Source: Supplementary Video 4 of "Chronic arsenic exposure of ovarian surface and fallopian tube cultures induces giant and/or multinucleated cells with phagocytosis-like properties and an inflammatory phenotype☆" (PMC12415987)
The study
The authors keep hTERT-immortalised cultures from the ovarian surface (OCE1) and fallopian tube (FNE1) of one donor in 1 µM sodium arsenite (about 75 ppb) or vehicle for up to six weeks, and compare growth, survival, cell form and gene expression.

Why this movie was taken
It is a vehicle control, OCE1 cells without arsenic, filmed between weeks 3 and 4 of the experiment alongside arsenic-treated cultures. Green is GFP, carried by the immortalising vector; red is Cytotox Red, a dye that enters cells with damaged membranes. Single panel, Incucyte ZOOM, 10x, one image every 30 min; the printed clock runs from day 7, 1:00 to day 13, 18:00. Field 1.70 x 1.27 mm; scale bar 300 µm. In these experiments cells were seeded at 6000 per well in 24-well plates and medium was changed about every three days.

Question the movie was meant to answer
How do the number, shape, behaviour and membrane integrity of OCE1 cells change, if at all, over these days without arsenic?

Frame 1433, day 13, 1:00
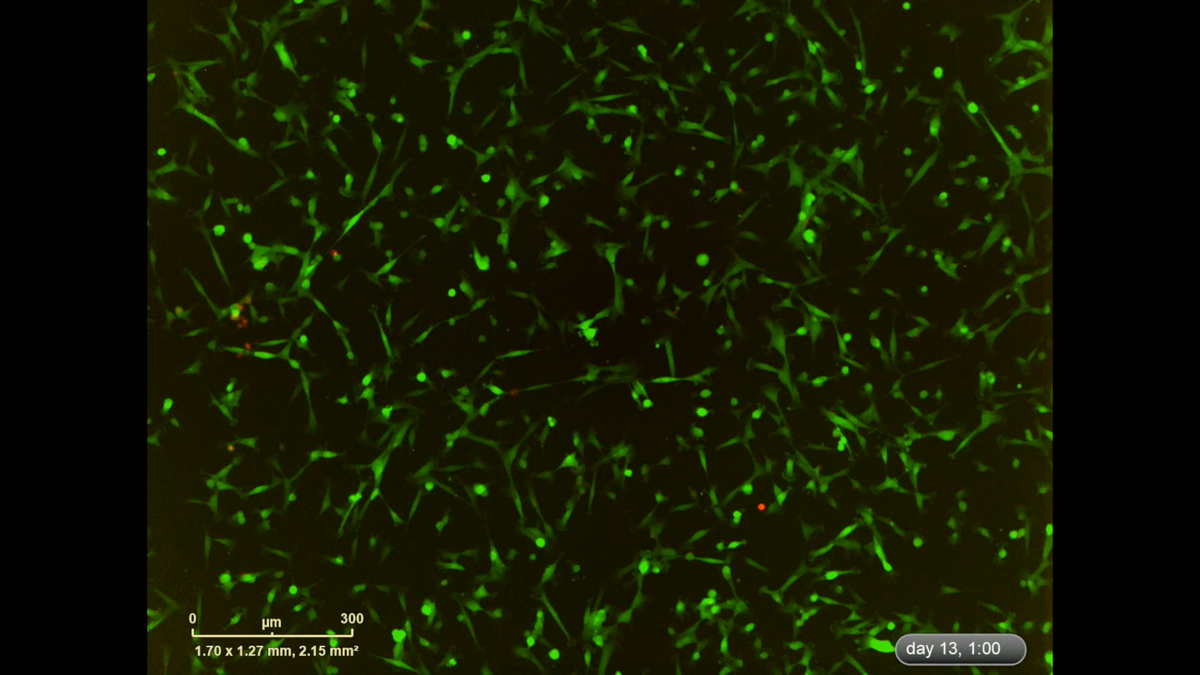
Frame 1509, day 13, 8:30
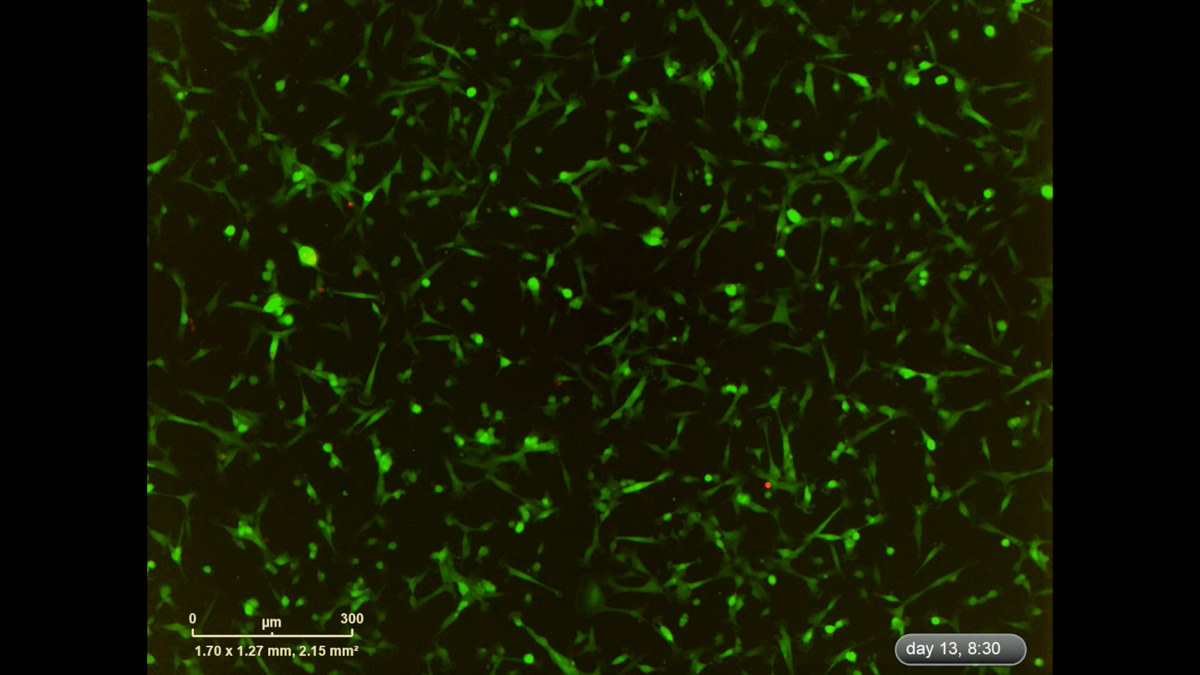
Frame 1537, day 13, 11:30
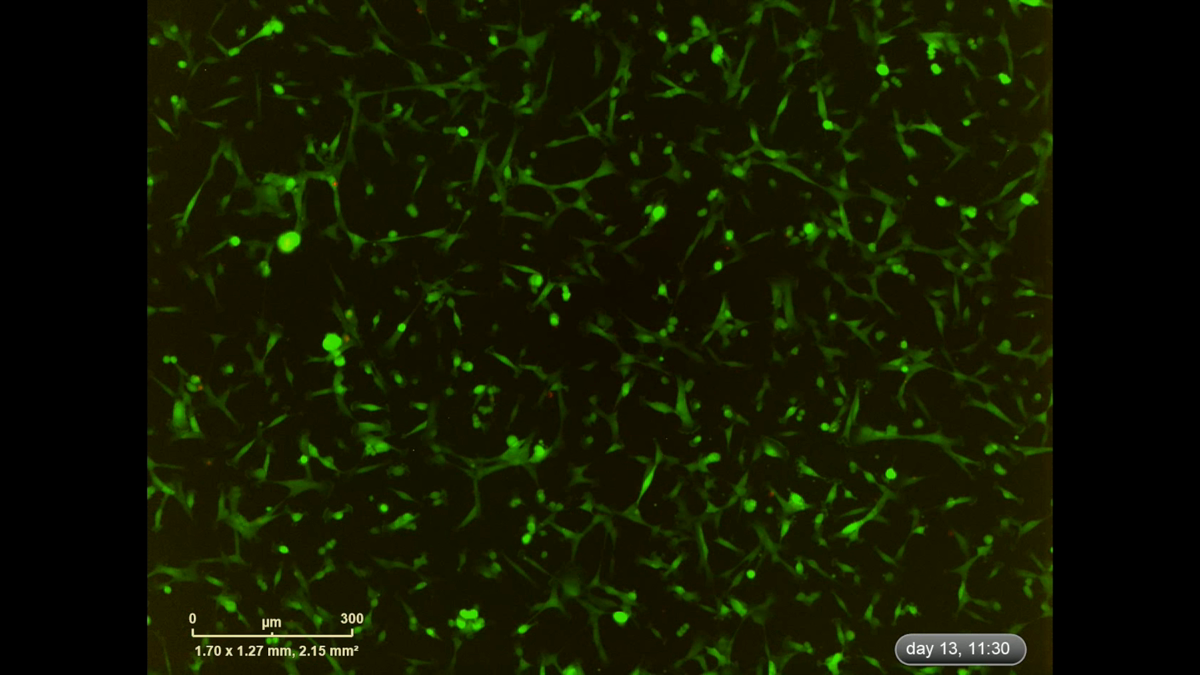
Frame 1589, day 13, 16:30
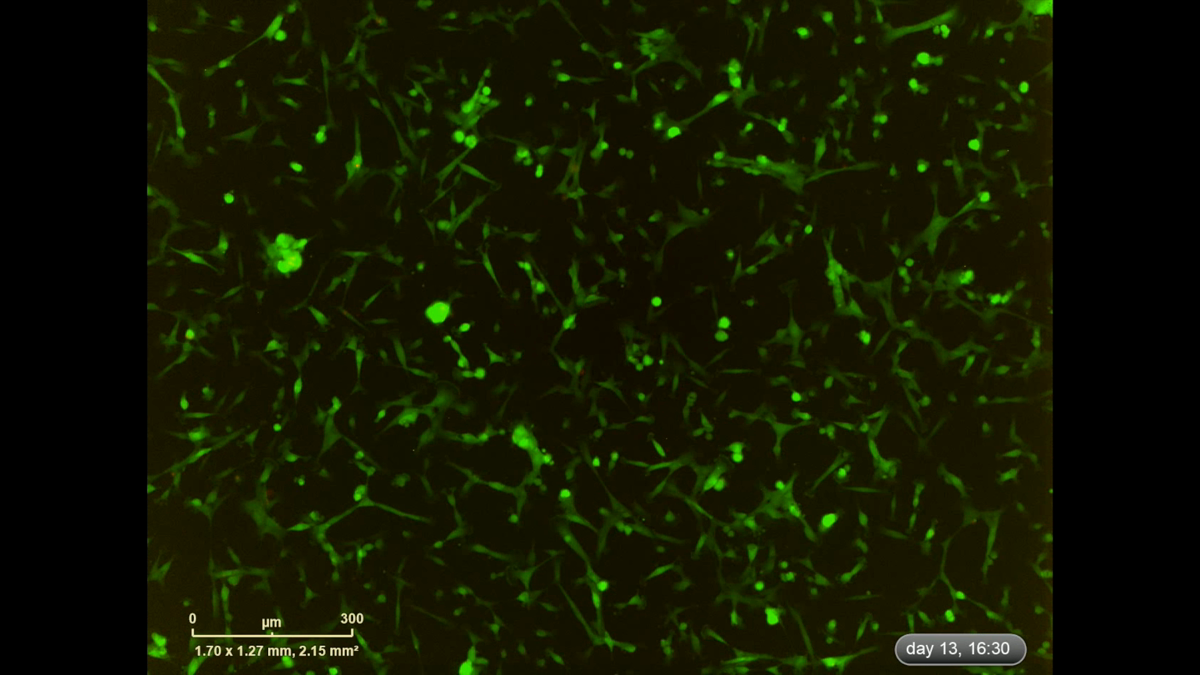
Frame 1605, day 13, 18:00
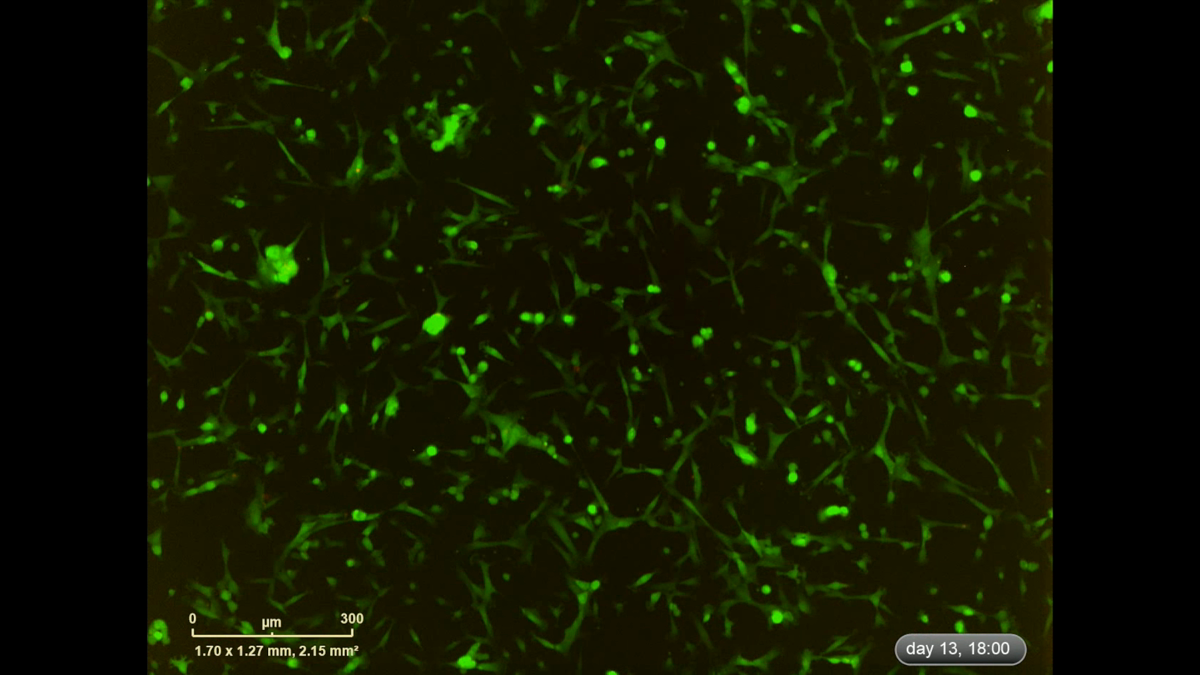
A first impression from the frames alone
Some motile spindle cells switch to compact aggregates, including ones without internal debris, and one travels as a unit. Seen: two large bright bodies stand near each other by day 13, 4:30. The second shows no internal dye, alternates between spread and rounded forms, and travels about 200 µm, fastest in one half hour. It tows a dye-positive fragment on a thin process, which is lost around 15:00-15:30. Another dye-negative group draws up into a ragged mass about 100 µm wide between 17:30 and 18:00. Inference: aggregation does not need enclosed debris. It could be an onset of spheroid-like compaction from adhesion or contractility outcompeting substrate attachment, several coincident mitoses, or in the compact body a giant polyploid cell. It appears without arsenic, so aggregates in treated wells could not be assigned to arsenic without comparing frequencies.

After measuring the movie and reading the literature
Untreated control cells clump; one gathers dead debris
Late in one crowded, arsenic-free well of ovarian surface cells, a few large live bodies form, and one of them draws a dead-cell fragment onto or into itself, which resembles the behaviour the paper describes only for arsenic-exposed giant cells.

What cannot be settled comes first. There is no nuclear label, no z-stack and no second OCE1 control well: Supplementary Videos 2 and 4 are one field, matching at 7 of 7 times with correlations above 0.998. Cell number per body, internalisation and cause are therefore untested, and frequency against arsenic cannot be compared, because the detector fires on spread giant cells there.

In this arsenic-free culture, solid bright bodies larger than 700 µm² average at most 0.23 per image until day 13, then 2.3-3.3 from 5:30. Images are distinct, and ordinary round cells keep the same brightness. Isolated large bodies also appear briefly on days 8 and 11.

The second body is real. It is present in 32 of 32 images from 2:30 to 18:00, alternates between elongated and round, and ends 261 µm from its start, with two fast half hours. It begins as touching lobes, and small round cells touching it later lie within its outline. It does not divide. The ragged group also forms, without red signal in its bright part, and is denser an hour later in the longer video.

The first reader's account of the dye is wrong. The fragment accompanying the second body is not lost. The body's core is free of red excess until 15:00; the spot reaches its edge at 15:30 and a spot stays within the outline in 6 of 6 images to 18:00. In those images no other bright object except the first, debris-bearing body shows such a signal: 0 of 34 detections. Against uptake, the spot is back at the rim at 18:00 and weaker at 19:00, so a fragment merely stuck on remains possible.

The best explanation is clumping of live cells in an overgrown well; the authors replated for high confluency. Against crowding as the trigger, GFP-covered area is only about 14-15% and does not rise at onset, and the FNE1 control shows no such body, although it is another cell type and ends on day 11. A single giant cell is a serious rival, since 1-2% of vehicle cells are giant or multinucleate.

The parts of the paper read report engulfment under arsenic only. Spontaneous clumping is known in mesenchymal stem cells and ovarian cancer lines. What is left is one event in one untreated well: a large body gathering dead debris without arsenic.

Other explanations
1) Single giant, multinucleate or macrophage-type cell, about 35% for body 2. For: smooth outline, moves and respreads as one unit, gathers debris; vehicle cultures contain about 1-2% giant or multinucleate cells. Macrophage score is low but not zero in vehicle, about 1-2 against about 20 with arsenic, which weakens the macrophage version. Against: lobes at birth, joining cells. Decisive test (nuclear label) unavailable.
2) Fragment stuck to, above or below the body, not inside, about 40%. For: no z; back at the rim at 18:00; weaker at 19:00. Against: 6 of 6 images within the outline.
3) Coincident mitoses, under 3%: lasts 15.5 h, about 1100 µm², no daughters.
4) Imaging artefact, under 2%: distinct images, steady clock, stable reference brightness 196-202.
5) Debris needed to start a clump. The ragged group (1 event) has no red excess in its bright part, but debris that lost its dye would be missed; body 2 starts without core dye, yet next to the debris-bearing body 1.

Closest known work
Nearest: PMC12415987 (source, opened): giant cells engulf dying-cell remnants; same kind of event, there under arsenic. Left as new: 1 such gathering event by body 2 in vehicle, uptake itself unproven.
PMC6815607 (opened, passages): human mesenchymal stem cells in serum-replacement medium adhere loosely, migrate and merge into spheroids over days 1-6 in dishes; same clumping mechanics, different cells and medium.
PMC7140084 (opened, passages): serous ovarian cancer lines form multicellular structures spontaneously in adherent culture; same kind, but malignant and largely floating.
PMC6137025 (opened, passages): OV90/OVCAR3 release live spheroids in routine culture; collective detachment filmed from organoids; malignant.
PMC7787963, PMC5511858 (search openings only): fibroblast aggregates in suspension; myofibroblast spheroids.

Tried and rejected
Phase correlation for drift was erratic because the signal is moving cells. First detector on Video 6 locked onto haze; a check returned nothing; the local-background version finds the known bodies in the main movie. The same detector on arsenic movies mostly reports spread giant cells and was discarded for comparison. Video 2 rejected as a replicate. Mitosis rejected on duration and size. Medium-change times are not given, so a link to feeding was not tested.

